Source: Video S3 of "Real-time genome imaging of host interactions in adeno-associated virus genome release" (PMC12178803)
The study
The authors use live fluorescence microscopy in human U2OS cells to follow genomes of a self-complementary AAV2 gene-therapy vector after they leave the capsid, and test which host factors act on them.

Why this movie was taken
It is part of the work on where released genomes sit in the nucleus. U2OS cells expressing OR-EGFP were transduced with scAAV2-ANCH-mCherry (100 viral genomes per cell) for 24 h. OR-EGFP (green) binds the ANCH sequence on double-stranded vector DNA, so a released genome appears as a green focus; unbound OR-EGFP can also give green signal. Blue is Hoechst, staining condensed chromatin. The plasma membrane was permeabilized with digitonin, which leaves the nuclear membrane intact but lets soluble nuclear proteins diffuse out, then low-concentration Benzonase (a nuclease) was added. Single panel, one nucleus; maximum projection of 5 confocal slices over 4 µm. Methods give one image every 30 s for 20 min, which fits the 40 frames. No clock or scale bar is visible in the supplied frames.

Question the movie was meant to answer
How do the green foci and the Hoechst-stained chromatin behave, and how are they positioned relative to each other, during nuclease treatment?

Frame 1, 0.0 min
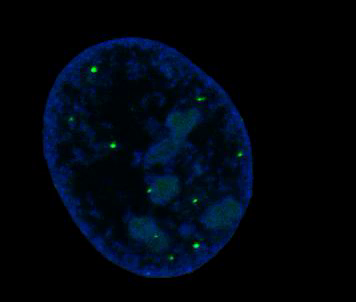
This is the nucleus of a human U2OS cell carrying scAAV2 genomes that have left their capsids. A self-complementary genome can fold into double-stranded DNA without second-strand synthesis, and OR-EGFP then gathers on its ANCH sequence. Each focus therefore reports one released genome or a tight cluster. Host DNA is packed with histones, its densest parts typically lying against the lamina and around nucleoli. With the plasma membrane opened by digitonin, Benzonase, which cuts both DNA and RNA, can be used to probe how well chromatin and vector DNA hold together and in place.

At the start, the nucleus keeps a smooth, intact outline, with a continuous Hoechst-rich rim and patchy chromatin inside surrounding large chromatin-poor spaces. About ten genome foci of unequal brightness are scattered through it, mostly in or beside weakly stained regions; one is elongated, perhaps a stretched genome, neighbouring genomes or motion. One borders a large rounded body and another overlaps one, though projection cannot prove contact. These bodies are probably nucleoli holding unbound OR-EGFP, although their Hoechst signal is unusual and might reflect RNA or overlying chromatin. The low EGFP background elsewhere fits loss of soluble protein. No digestion can be judged yet.

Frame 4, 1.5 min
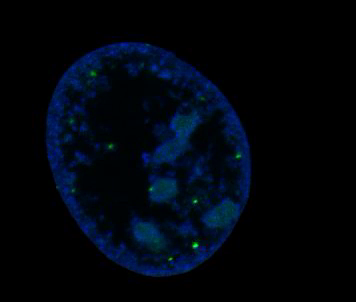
The chromatin is drawing together into coarser clumps and a thicker layer at the nuclear periphery, leaving the interior emptier, most clearly in the half away from the large rounded bodies. The nucleus also contracts by about 5% in projected area, more than half of it in the first 30 seconds, but keeps its smooth outline, so the envelope appears to be holding. Benzonase may be cutting linker DNA and RNA that keep chromatin spread out. Divalent ions could equally compact it, since raising magnesium or calcium alone condenses chromatin in digitonin-permeabilized HeLa cells (PMC3694102), and a focal shift could contribute.

The vector genomes mostly keep their places, moving only slightly, as the shrinking nucleus would carry them. Several nonetheless lose OR-EGFP signal. A bright focus near one end of the nucleus and the one in the large chromatin-poor space each lose more than half, the elongated one near the shoulder shortens and then dims, and the focus over the lower rounded body fades until it is barely visible. The equally bright focus near the other end holds steady, so uniform bleaching is unlikely; digestion, OR-EGFP release or movement out of the imaged slices remain possible. A weak focus emerging near the far rim probably entered the imaged depth.

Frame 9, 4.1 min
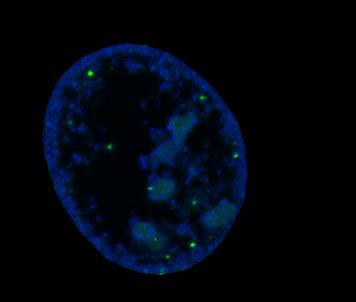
The chromatin collapse has nearly stopped. The peripheral layer becomes a little smoother and more continuous, but the interior clumps and large chromatin-poor spaces keep their arrangement, and the nucleus shrinks by less than another 2%. Much of the rapid compaction available under these conditions may already have happened, with the lamina and remaining chromatin contacts probably holding the rest in place.

The vector genomes also stay put relative to nearby chromatin and the rounded bodies, while their OR-EGFP signals change in opposite directions. The focus near one end of the nucleus that had lost more than half its signal regains its starting brightness, and the one near the shoulder recovers most of its own, both mainly after 2.6 min, so those losses were not digestion. The faded focus over the lower rounded body also strengthens, and a new focus emerges at the nuclear edge at 4.1 min. Meanwhile the weak focus by the far rim fades from view and one between the rounded bodies dims by about a third. The whole nucleus slides slightly sideways over the same minutes, so axial movement or tilt would explain these mixed changes best, although local genome compaction could add to the brightening. General genome destruction is not evident.

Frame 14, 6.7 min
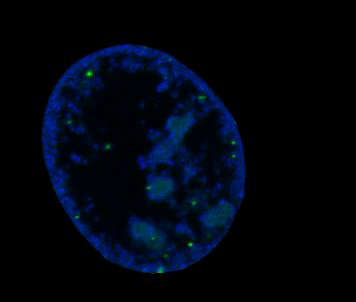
The host chromatin stays in its collapsed arrangement, with the peripheral layer and interior clumps keeping their places and only one clump below the rim becoming more distinct. Most vector genomes hold position with it, suggesting that they are caught in a structure that nuclease treatment has not yet freed.

The main change is at the nuclear edge. A second OR-EGFP focus, barely visible before, brightens beside an existing one to a peak near 5.6 min, while that neighbour stays put but dims by about 40%. A focus also appears at the opposite rim by 4.6 min, too far along it to be the one that faded earlier and with no visible travel between the two. A third, at the nearby end of the nucleus, brightens, and a weak one shows briefly below the rim near the single clump. So many arrivals together, as the neighbour and several interior foci lose signal, argue for a change in imaged depth as the nucleus settled or tilted. That exchange also makes one genome splitting in two an unlikely reading of the pair.

The focus near the shoulder of the nucleus dims and lengthens into a short doublet, perhaps a loosening cluster or two adjacent genomes. The dimming of other foci fits the depth change, although bleaching, OR-EGFP loss or early cutting could add to it.

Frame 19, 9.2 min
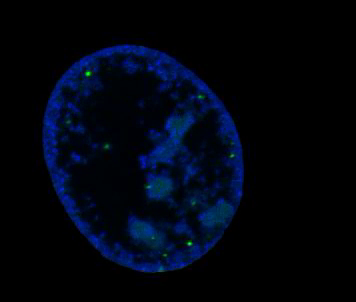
The compacted chromatin is holding, and the nucleus tightens only slightly more, its envelope still smooth. The exception is the clump below the rim that had become more distinct: it weakens from about 7.7 min while Hoechst signal strengthens between it and the periphery. The clump may be settling into the peripheral layer, or the imaged depth may have shifted.

The vector genomes that change most lie at the nuclear edge. One of the paired foci fades over about two minutes while its close neighbour persists and regains some brightness, the focus at the opposite rim dims steadily and is lost by about 9 min, and the one at the nearby end of the nucleus dims but remains. None visibly drifts inward first. These foci had only recently appeared, and the two brightest foci deeper in the nucleus brighten modestly as they fade, so the earlier exchange is running in reverse. A return of the imaged depth explains this best, though local cutting or OR-EGFP loss cannot be excluded for any single focus.

Interior genomes keep their places beside chromatin and the rounded bodies, arguing against general release. The shoulder doublet never separates and looks more compact again, weakening my idea of a loosening cluster.

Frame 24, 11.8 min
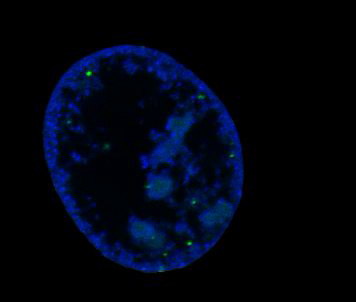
The nucleus has reached a near-steady state: the compacted chromatin and the envelope hold their shape, with no further collapse visible. Hoechst signal keeps rising slowly over the chromatin, probably through dye binding or display rather than new movement. Any continuing Benzonase cutting is therefore not freeing enough host chromatin to rearrange it at this scale.

The vector genomes also stay in place, but two interior ones change in opposite ways. The genome lying between the rounded bodies regains a compact, brighter OR-EGFP focus by about 10.8 min and stays brighter than at 9.2 min, so its earlier dimming was not irreversible digestion. A small axial shift or local condensation could explain the recovery. The genome in the large chromatin-poor space instead fades by about 40% without moving. Its exposed position might make it easier for nuclease to reach, but loss of OR-EGFP, bleaching or a focal shift would look the same.

This genome is not entirely isolated: a small Hoechst-stained clump stays beside it, at the tip of a faint strand leading back toward the peripheral chromatin. Sparse chromatin could therefore tether it, as could RNA, nuclear scaffold or chromatin outside the imaged slices.

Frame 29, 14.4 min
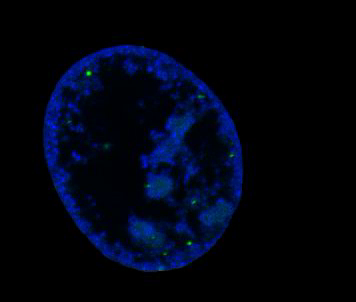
The nucleus stays at its plateau, with compacted chromatin, rounded bodies and envelope holding their arrangement apart from a barely detectable further tightening. The vector genomes remain fixed beside the same chromatin clumps and rounded bodies, so neither host nor vector DNA is being visibly mobilised. Hoechst signal meanwhile rises by roughly another 6%, so there is no sign of bulk DNA loss, although dye uptake could mask a modest one.

The clearest loss of OR-EGFP is from the genome among the small chromatin clumps near the far rim, which dims by about a fifth without moving. The genome in the large chromatin-poor space holds the level it had reached, which weakens my suggestion that its exposed position makes it especially vulnerable. Slow bleaching, gradual OR-EGFP loss or a small focal change could explain the dimming.

The persistence of the foci does not prove the DNA is uncut. OR-EGFP packed along ANCH may shield it, fragments may stay tethered, and Benzonase, close to the size that passes nuclear pores slowly, may act only weakly inside.

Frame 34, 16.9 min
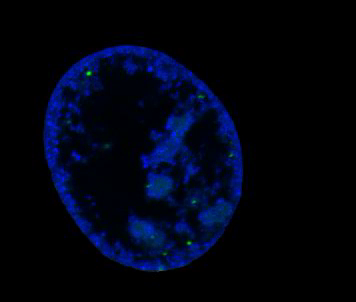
The nucleus has stayed at its plateau. The compacted chromatin, the rounded bodies and the envelope are essentially unchanged over these two and a half minutes, and every vector genome visible at 14.4 min is still there, beside the same neighbours. The genome among the small clumps near the far rim remains visible at almost the same level. The focus at the edge of the middle rounded body and the one in the large chromatin-poor space each weaken by about a fifth, which bleaching or slow OR-EGFP loss could explain.

No focus vanishes abruptly, so nothing here looks like a genome diffusing away after being cut free. That is limited evidence for an anchor, because exogenous DNA is reported to be essentially immobile in the nucleus (PMC2694274): a severed genome might simply stay trapped among the surrounding chromatin. The stillness is weak evidence too, because permeabilized cells probably also lose the ATP that drives much of normal chromatin motion.

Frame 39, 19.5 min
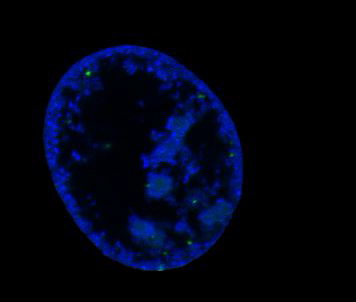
The nucleus ends the movie at its plateau, with chromatin, rounded bodies and envelope unchanged and the vector genomes still beside the same neighbours. A weak focus at the nuclear edge becomes slightly more distinct again from about 17.4 min next to its steadier neighbour. It is probably the partner I described as fading earlier, so that fading was more likely a change in imaged depth or OR-EGFP signal than digestion. The bright focus near one end of the nucleus dims by about a third and the smaller one beside it more modestly, neither moving, as bleaching, slow OR-EGFP loss or a small depth change could explain.

Over the whole movie, host chromatin collapsed early and then held, while most genomes kept their relative positions, many in or beside chromatin-poor space in these slices. This suggests that released genomes are anchored or entrapped even where little dense chromatin is visible, although small clumps often lie beside them and chromatin above or below is not imaged. Without an untreated or DNA-cutting control here, resistance to Benzonase cannot be separated from limited digestion.

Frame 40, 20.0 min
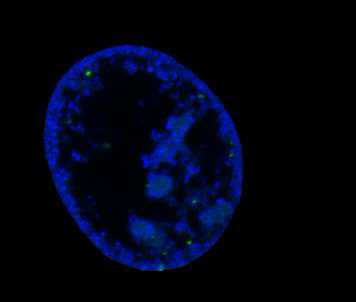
The nucleus did not visibly change over this last half-minute. The collapsed chromatin, rounded bodies and smooth envelope hold their arrangement, and each vector genome seen at 19.5 min remains beside the same neighbours, including both partners of the pair at the nuclear edge. The focus near the shoulder looks slightly weaker and the bright one near one end slightly stronger, while the one in the large chromatin-poor space is unchanged; one frame cannot separate such changes from ordinary flicker.

The weak edge partner's persistence supports my view that its earlier fading was not destruction of that genome. The movie therefore closes with host and vector DNA still held in place, probably by lamina contacts, residual chromatin, nuclear scaffold or simple trapping. Any cuts Benzonase has made have not visibly set either free, though this does not show that the DNA is intact.

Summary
Released scAAV2 genomes were marked by OR-EGFP bound to their double-stranded ANCH sequence, while Hoechst marked host chromatin. Digitonin opened the plasma membrane so that Benzonase could enter. At 0.0 min about ten genome foci lay within a smooth nucleus with patchy interior chromatin. By 1.5 min the chromatin was drawing into clumps and a thicker peripheral layer. Most of this collapse was complete by about 2 min. The nucleus had shrunk by roughly 5% in projected area at 1.5 min, 7% at 4.1 min and 10% by the end, with a near-steady state from about 11.8 min. Total Hoechst signal dipped by about 10% in the first two minutes, then rose to about a quarter above its starting level.

Most genomes kept their neighbours throughout, shifting only as the contracting nucleus would carry them. Their OR-EGFP signals changed unequally: some fell by more than half in the first two minutes and recovered, others dimmed gradually, and several edge foci appeared together near 4 to 6 min and weakened or vanished by about 9 min. A companion full-depth view of what appears to be this nucleus, at its late size, shows about twenty foci at different depths, including both partners of the edge pair at distinct heights. Changes in imaged depth therefore probably explain most appearances and losses. Lamina contacts, residual chromatin, nuclear scaffold or simple trapping probably held both DNAs in place. Nothing was visibly released.

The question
The movie answers this partly. Positioning is clear within the imaged slices: comparing 0.0, 4.1, 11.8 and 20.0 min, most foci lie in or beside weakly stained regions, at clump borders or near the rim, and stay there while chromatin condenses around them. They neither join the dense clumps nor drift away. One remains in the large chromatin-poor space, much dimmer, at 20.0 min. Host chromatin reorganises early (mostly 0.0 to 2 min) with no lasting loss of Hoechst signal. The effect of nuclease is unclear: without an untreated control, compaction, dimming and persistence cannot be attributed to Benzonase or to resistance. Staying in place does not prove an anchor either, since exogenous DNA barely moves in the nucleus (PMC2694274). Projection also limits claims of contact.

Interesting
1. Chromatin collapses and the nucleus shrinks within minutes, then both nearly stop, while Hoechst signal goes on rising. Cut linkers or RNA loss could let chromatin condense, but divalent ions alone compact chromatin in permeabilized cells (PMC3694102), and continuing dye uptake could raise the signal. The collapse is certain, its cause is not. Compare buffer alone, inactive Benzonase, RNase and DNase, using labelled histones.

2. A genome persists in the large chromatin-poor space, losing over half its OR-EGFP signal in the first minute and fading more slowly afterwards without leaving its place. A small chromatin clump stays beside it at the tip of a faint strand, and the companion view places it close to one face of the nucleus, so sparse or peripheral chromatin may hold it; RNA, scaffold or simple trapping are alternatives. I am fairly confident that it stays put, but unsure why. Test with RNase, salt extraction and genome FISH, including an untreated bleaching control.

3. The large rounded bodies keep Hoechst signal and more EGFP than the space around them after permeabilization. They are probably nucleoli, yet in the companion movie of an intact cell the presumed nucleoli are dimmer in OR-EGFP than the nucleoplasm. OR-EGFP may have moved into them or been selectively retained there, perhaps through RNA; overlying chromatin could explain the Hoechst. My confidence is moderate for identity and low for mechanism. Test with nucleolar markers, RNase, EGFP alone and full z-stacks.

